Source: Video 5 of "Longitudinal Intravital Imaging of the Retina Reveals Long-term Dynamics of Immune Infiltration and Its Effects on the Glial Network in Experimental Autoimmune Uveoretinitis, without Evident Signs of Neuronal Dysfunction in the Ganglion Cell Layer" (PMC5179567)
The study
The authors build a two-photon microscope set-up to image the retina of living, anaesthetised mice repeatedly over weeks, and use it to follow immune cells, microglia and neuronal calcium after mice are immunised with a retinal peptide (IRBP 1–20) to induce autoimmune eye inflammation.

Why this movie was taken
It shows a LysM.tdRFP mouse 28 days after immunisation, the same animal as Video S4 (day 21). Red: tdRFP in LysM+ cells (peripheral phagocytes: macrophages, monocytes, neutrophils). Blue: autofluorescence, mainly retinol in the retinal pigment epithelium; blood vessels and the optic nerve head do not fluoresce and appear as dark shadows. Single panel, displayed from 3D stacks (stated 1,400 × 1,400 × 300 µm, z-step 6 µm). The caption says one stack per minute for 20 min; the printed clock runs 0–1260 s over 15 frames, about 90 s apart if evenly spaced. Scale bar 300 µm.

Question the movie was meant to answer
Where are LysM+ cells in the retina at this stage, and do they move over about 20 min, and if so how fast and in which direction?

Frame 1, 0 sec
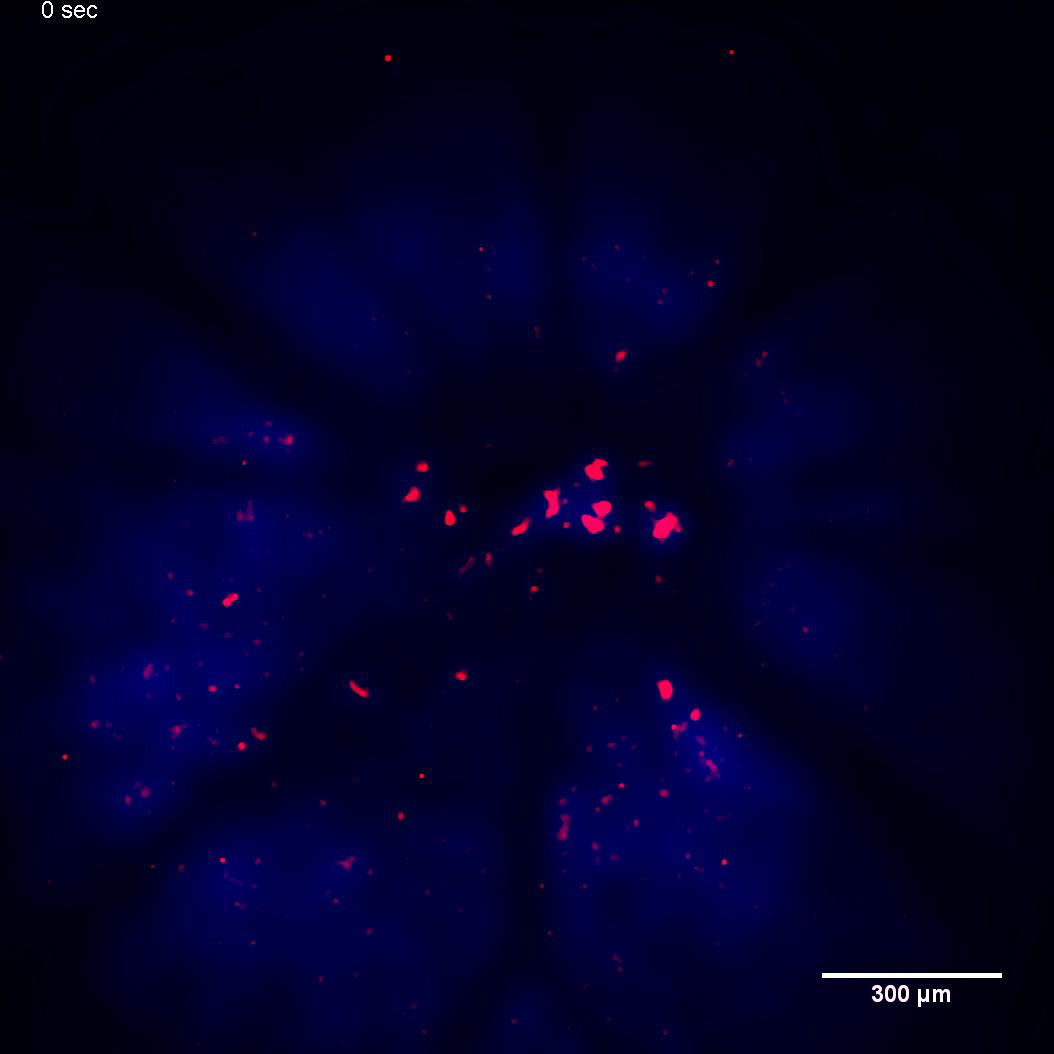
The mouse retina normally keeps blood leukocytes out. Tight endothelial junctions seal its vessels, the retinal pigment epithelium (RPE) seals it from the choroid, and resident microglia do most of the local surveillance. Immunisation with IRBP peptide primes T cells against a photoreceptor-matrix protein. In this model, activated T cells are known to open these barriers and recruit monocytes, macrophages and neutrophils, the LysM+ cells that tdRFP reports here.

At day 28, LysM+ cells are plentiful but unevenly spread. The largest, brightest bodies gather at the centre, where the dark radial vessel shadows converge on the optic nerve head. Several are about 30–45 µm across, too big for one ordinary leukocyte, so they are probably packed clusters or swollen macrophages, though glare may enlarge them. This site is a plausible entry or retention point, since large vessels converge there. Smaller, fainter cells scatter across the RPE-backed sectors, mostly on the lower and left sides. Their dimness may mean greater depth, which a flattened stack cannot settle. Some are elongated, as crawling or vessel-hugging cells can be, but shape alone does not prove movement. The time series will test whether these cells are migrating or have settled into the tissue.

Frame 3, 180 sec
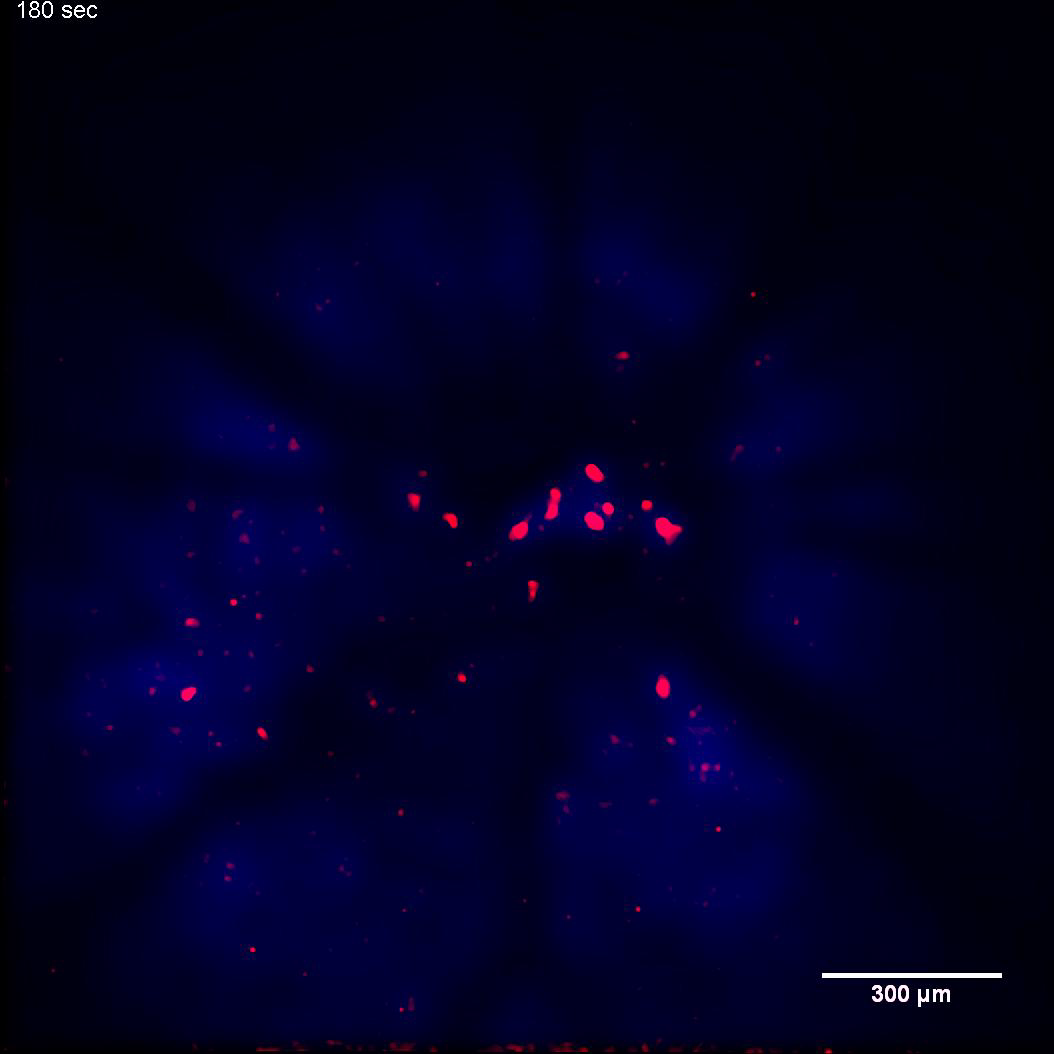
Most of the large LysM+ cells around the optic nerve head hold their ground over these three minutes, shifting by about 15 µm or less while their outlines change. This suggests phagocytes attached to vessels or tissue rather than leaving, though eye movement can also alter outlines. Two touching bodies in the central group become distinct, which supports the idea that some large bodies were clusters. Just below the disc, a small rounded cell becomes about 30 µm long without travelling, so its elongation is not evidence of migration.

The periphery is mixed. Cell-sized bodies in the upper-left sector and at the lower-left vessel border stay within about 10 µm, as adherent cells would. By contrast, a curved cell in the lower-left vessel shadow disappears within 90 s, leaving only faint, small spots nearby, and a bright body appears in the left RPE-backed sector where no comparable cell lay 90 s earlier. Most of the tiniest specks do not recur in place, and those in the lower-right sector fall by nearly half as RPE autofluorescence there dims slightly. Some are probably blood-borne or briefly adherent leukocytes, but noise, depth changes and RPE signal could contribute. At this sampling their speeds and directions cannot be linked reliably.

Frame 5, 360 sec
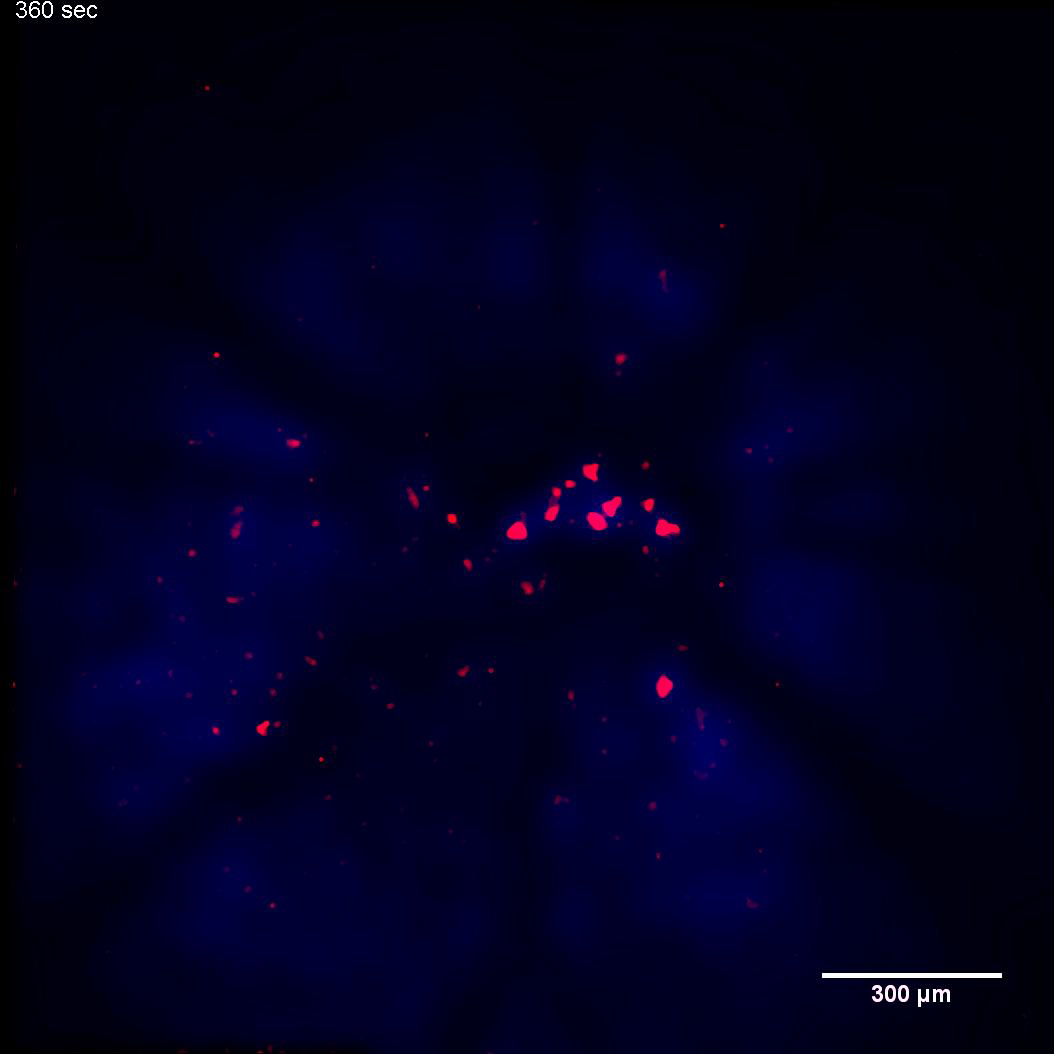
The LysM+ phagocytes at the optic nerve head still do not migrate. Over these three minutes the main bodies stay within about 10–15 µm of their starting points and share no direction, so net speed is at most a few µm/min. In infected mouse skin, LysM+ neutrophils crawl at about 8 µm/min [PMC2645696], so these cells are probably anchored or arrested. The elongated body between the left-hand body and the central pair, about 58 µm long at 180 s, resolves into two about 35 µm apart, again suggesting a cluster. The smaller member of the central pair enlarges, perhaps by spreading or gaining a cell.

Away from the disc, the large body below and to its right becomes two-lobed at 270 s, then compact again at 360 s in the same place. The central pair also stretches along that diagonal at 270 s, so eye movement during the stack is at least as likely as a real lobe. A cell at the lower-left vessel border stays put but becomes larger and irregular.

By contrast, the bright body in the left RPE-backed sector, newly seen at 180 s, is gone by 270 s. That brief stay fits a leukocyte pausing in a vessel, although movement in depth remains possible.

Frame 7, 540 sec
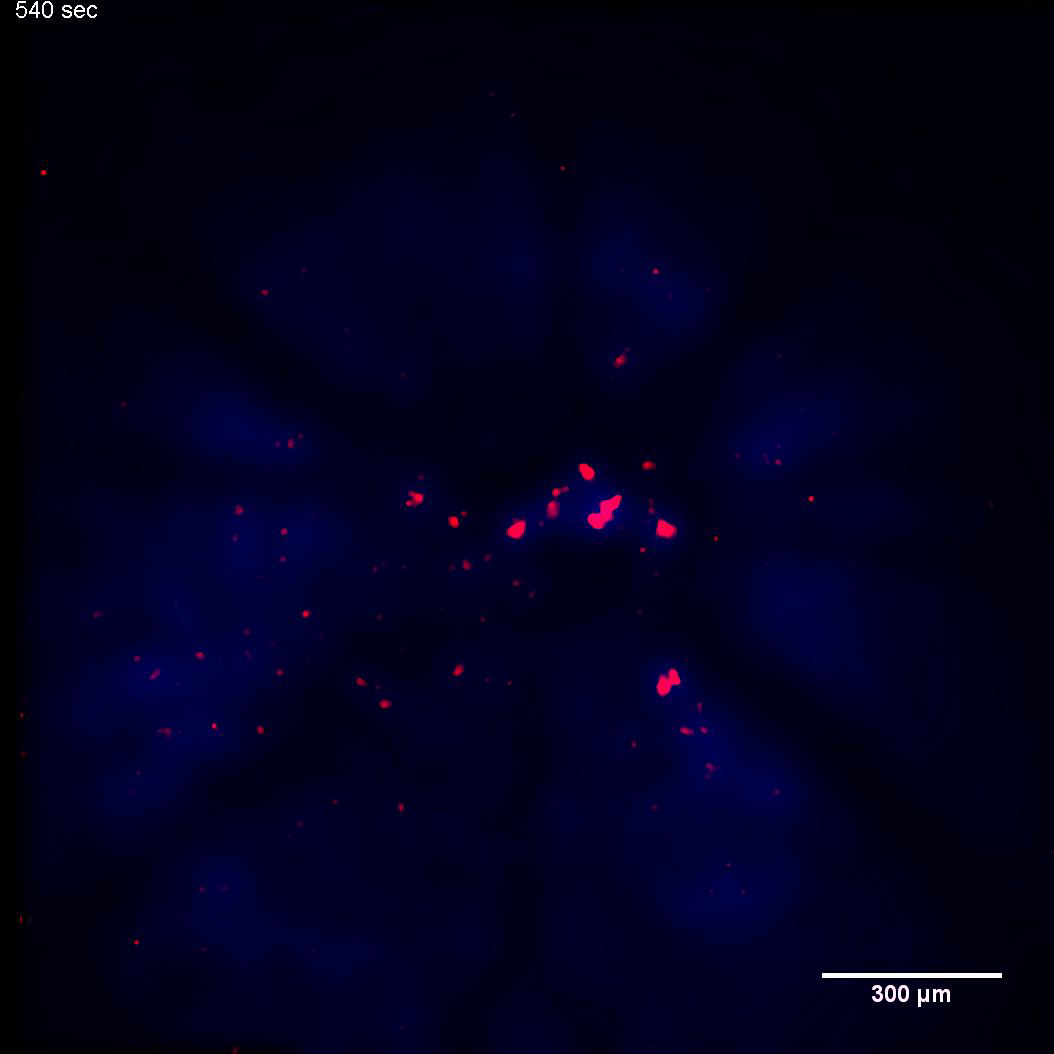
The LysM+ phagocytes around the disc stay put through the ninth minute. The central pair, separate at 360 s, touches at 450 s and forms one elongated mass by 540 s without either end moving more than about 10 µm. The large body below and to the right of the disc is compact at 450 s, then two-lobed at 540 s with the same spacing and direction as at 270 s. Two neighbouring cells or a phagocyte repeatedly extending a lobe could do this. But the central pair and this body, almost 300 µm apart, stretch along the same diagonal at 540 s, so eye movement during the stack is the simpler explanation.

Other cells lose signal in place. The lower-left vessel-border body shrinks to a small spot, and the cell just below the disc fades to faint specks, through departure, a change in depth or weaker detection.

Not all outlying cells are transient: in the lower-left vessel shadow, one goes from faint to curved to rounded within about 10 µm, as an adherent cell might. There is still no shared direction of travel.

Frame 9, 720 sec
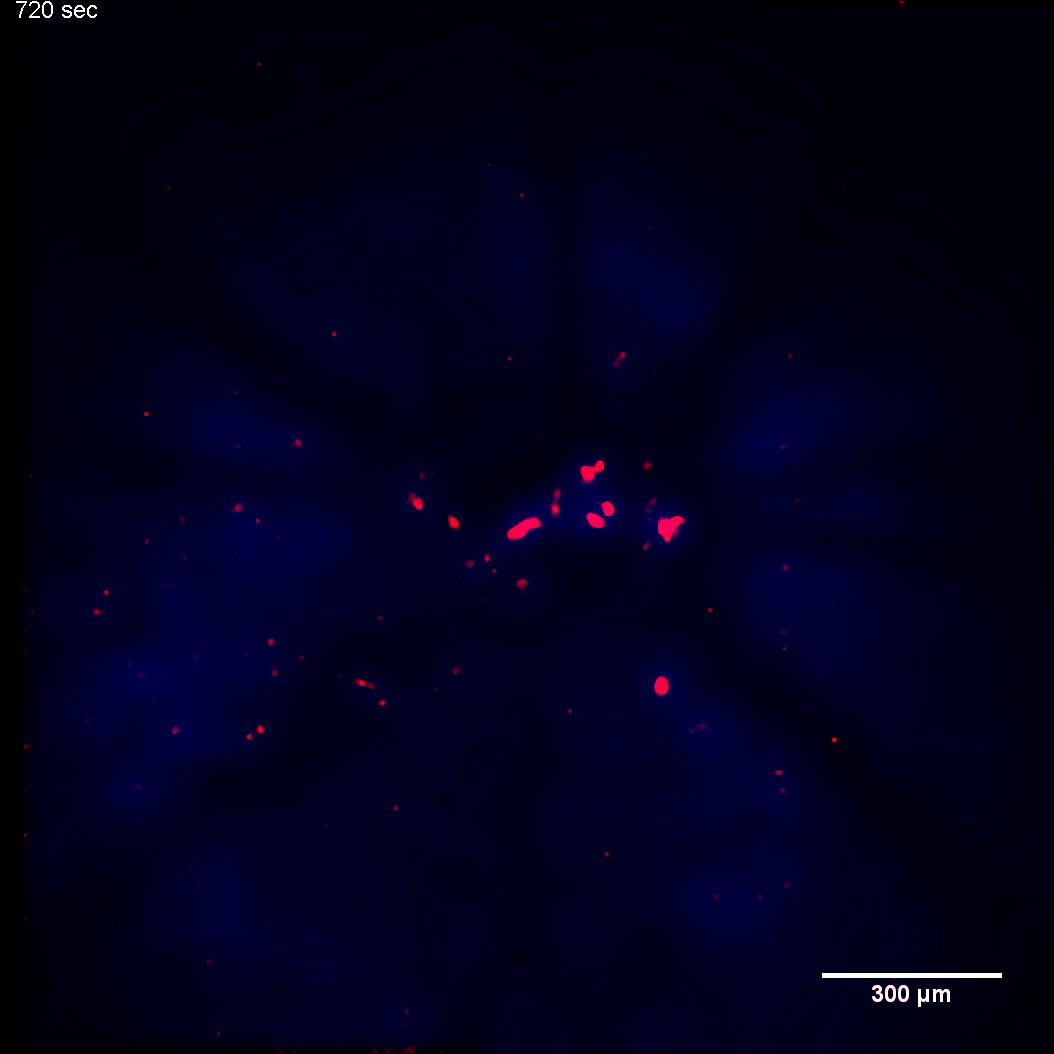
The large LysM+ phagocytes around the optic nerve head remain in place at 12 minutes, supporting arrest or anchoring rather than migration. The body on the left of the disc lengthens to about 55–60 µm by 720 s, while those at the top and right gain lobes. All three extend about 20–25 µm in the same direction while their original ends stay put. Separate cells following a shared chemotactic cue could do this, but eye movement during a stack, duplicating cells at certain depths, is more likely, because the stretch at 540 s ran along the same diagonal in other bodies.

Those earlier stretches have gone: the central pair is separate again from 630 s, and the body below and to the right of the disc becomes a single compact oval.

A cell just below the disc brightens again within about 20 µm of its former place, where only faint specks remained, so its earlier fading need not have been departure. Two cells in the lower-left vessel shadow also persist, while smaller spots continue to turn over untraceably.

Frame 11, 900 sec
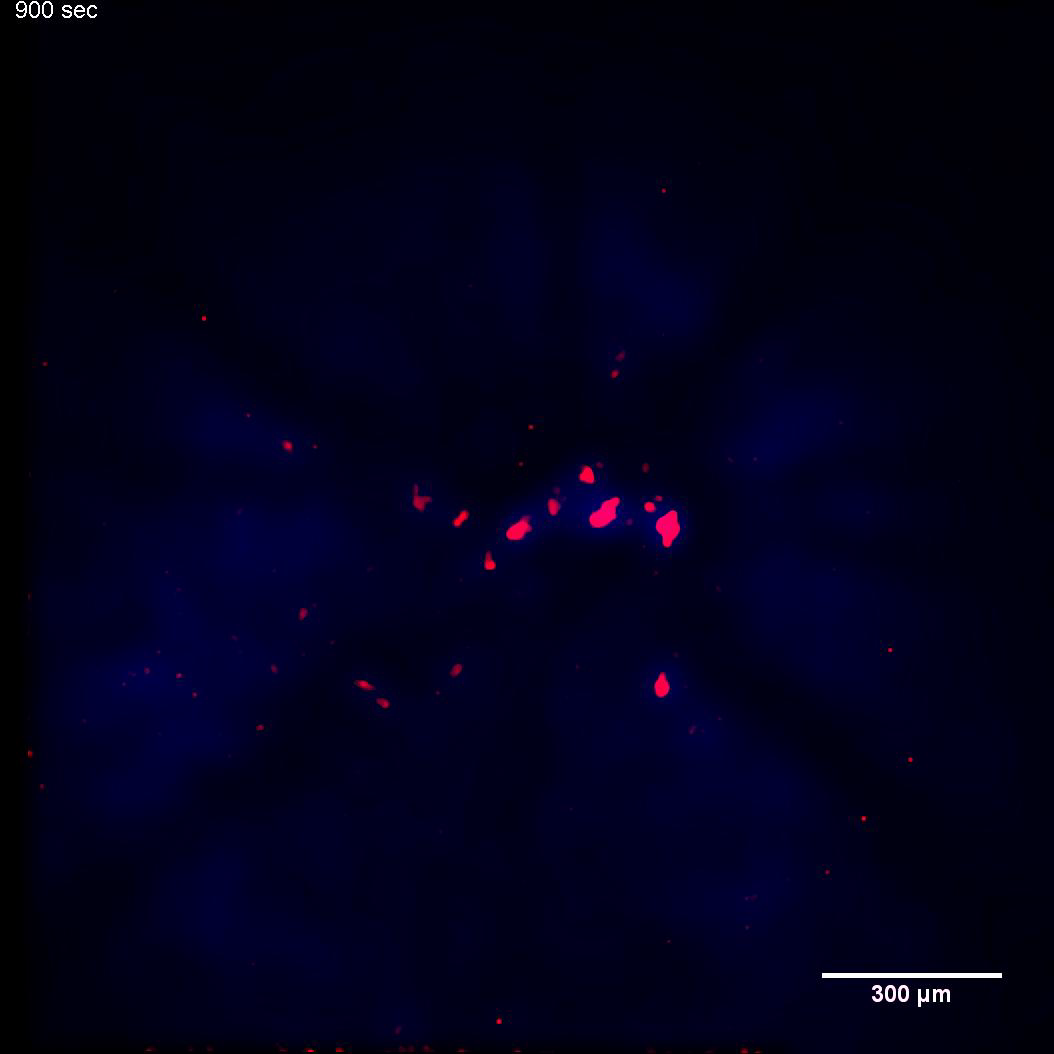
The LysM+ phagocytes around the optic nerve head stay arrested through 15 minutes. The lobes reported at 720 s have largely gone by 810 s with no cell displaced, which weakens the idea of chemotactic extension. By 900 s the central pair fuses again, and the body left of the disc lengthens along a similar diagonal to a smaller neighbour. This recurring stretch fits eye movement during stacks better than new contacts, though the right-hand body's different change could include real reshaping.

Around this stable core, smaller LysM+ cells reappear at sites used before. The body beside the right-hand one, dim at 720 s, is as bright at 810 s as it was through most of the earlier record. Below-left of the disc, a speck becomes cell-sized where a similar cell showed in the first five minutes, and a cell in the left sector occupies the site of one seen at 540 s. All three hold position at 900 s, so intermittent detection explains them at least as well as fresh adhesion. A cell in the upper-left sector lies about 17 µm farther outward at 900 s, but most of that shift comes as the 720 s stretch disappears, and the RPE behind it shifts the same way. Crawling is therefore not established. Meanwhile the cell below the disc fades, and a lower-left pair dims to a speck.

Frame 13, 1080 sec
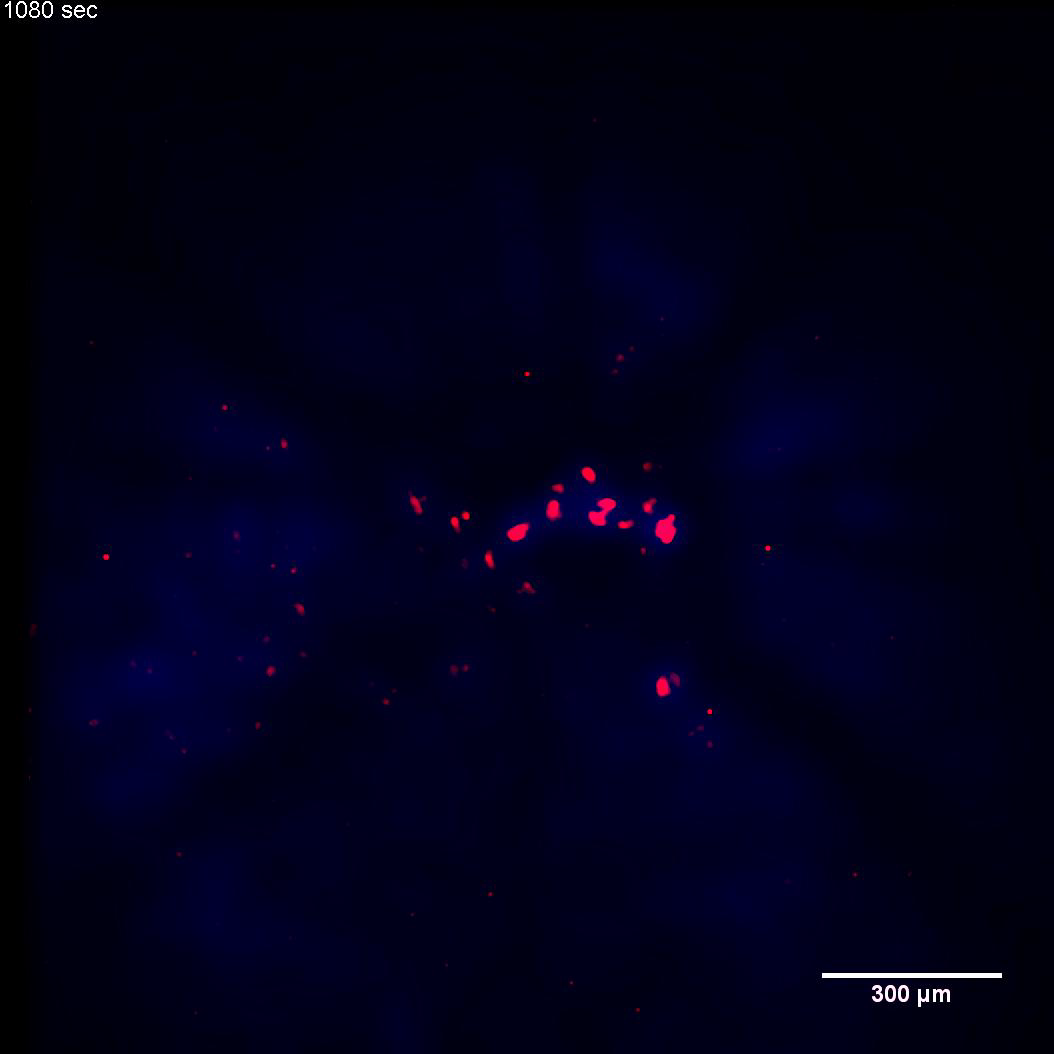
The LysM+ phagocytes around the optic nerve head are still arrested at 18 minutes: the main bodies end within about 10 µm of their 900 s positions, with no common heading. The central pair separates at 990 s and is bridged again by 1080 s, while the right-hand body briefly carries a lobe, so outlines change without net travel. Below and to the right of the disc, the large oval body regains a dim companion about 20–25 µm away, either a neighbouring cell or a displaced copy from eye movement.

The upper-left cell stays within about 7 µm, so it still gives no evidence of sustained migration. The cell just below the disc reappears in place, favouring a resident cell moving in and out of detectability over repeated arrivals. A speck between the central and right-hand bodies becomes cell-sized at a site where small spots have come and gone since the start, so a change in depth or stretching by eye movement is as likely as spreading. In the lower-left vessel shadow, the paired cells fade without moving away, so departure cannot be distinguished from lost detection.

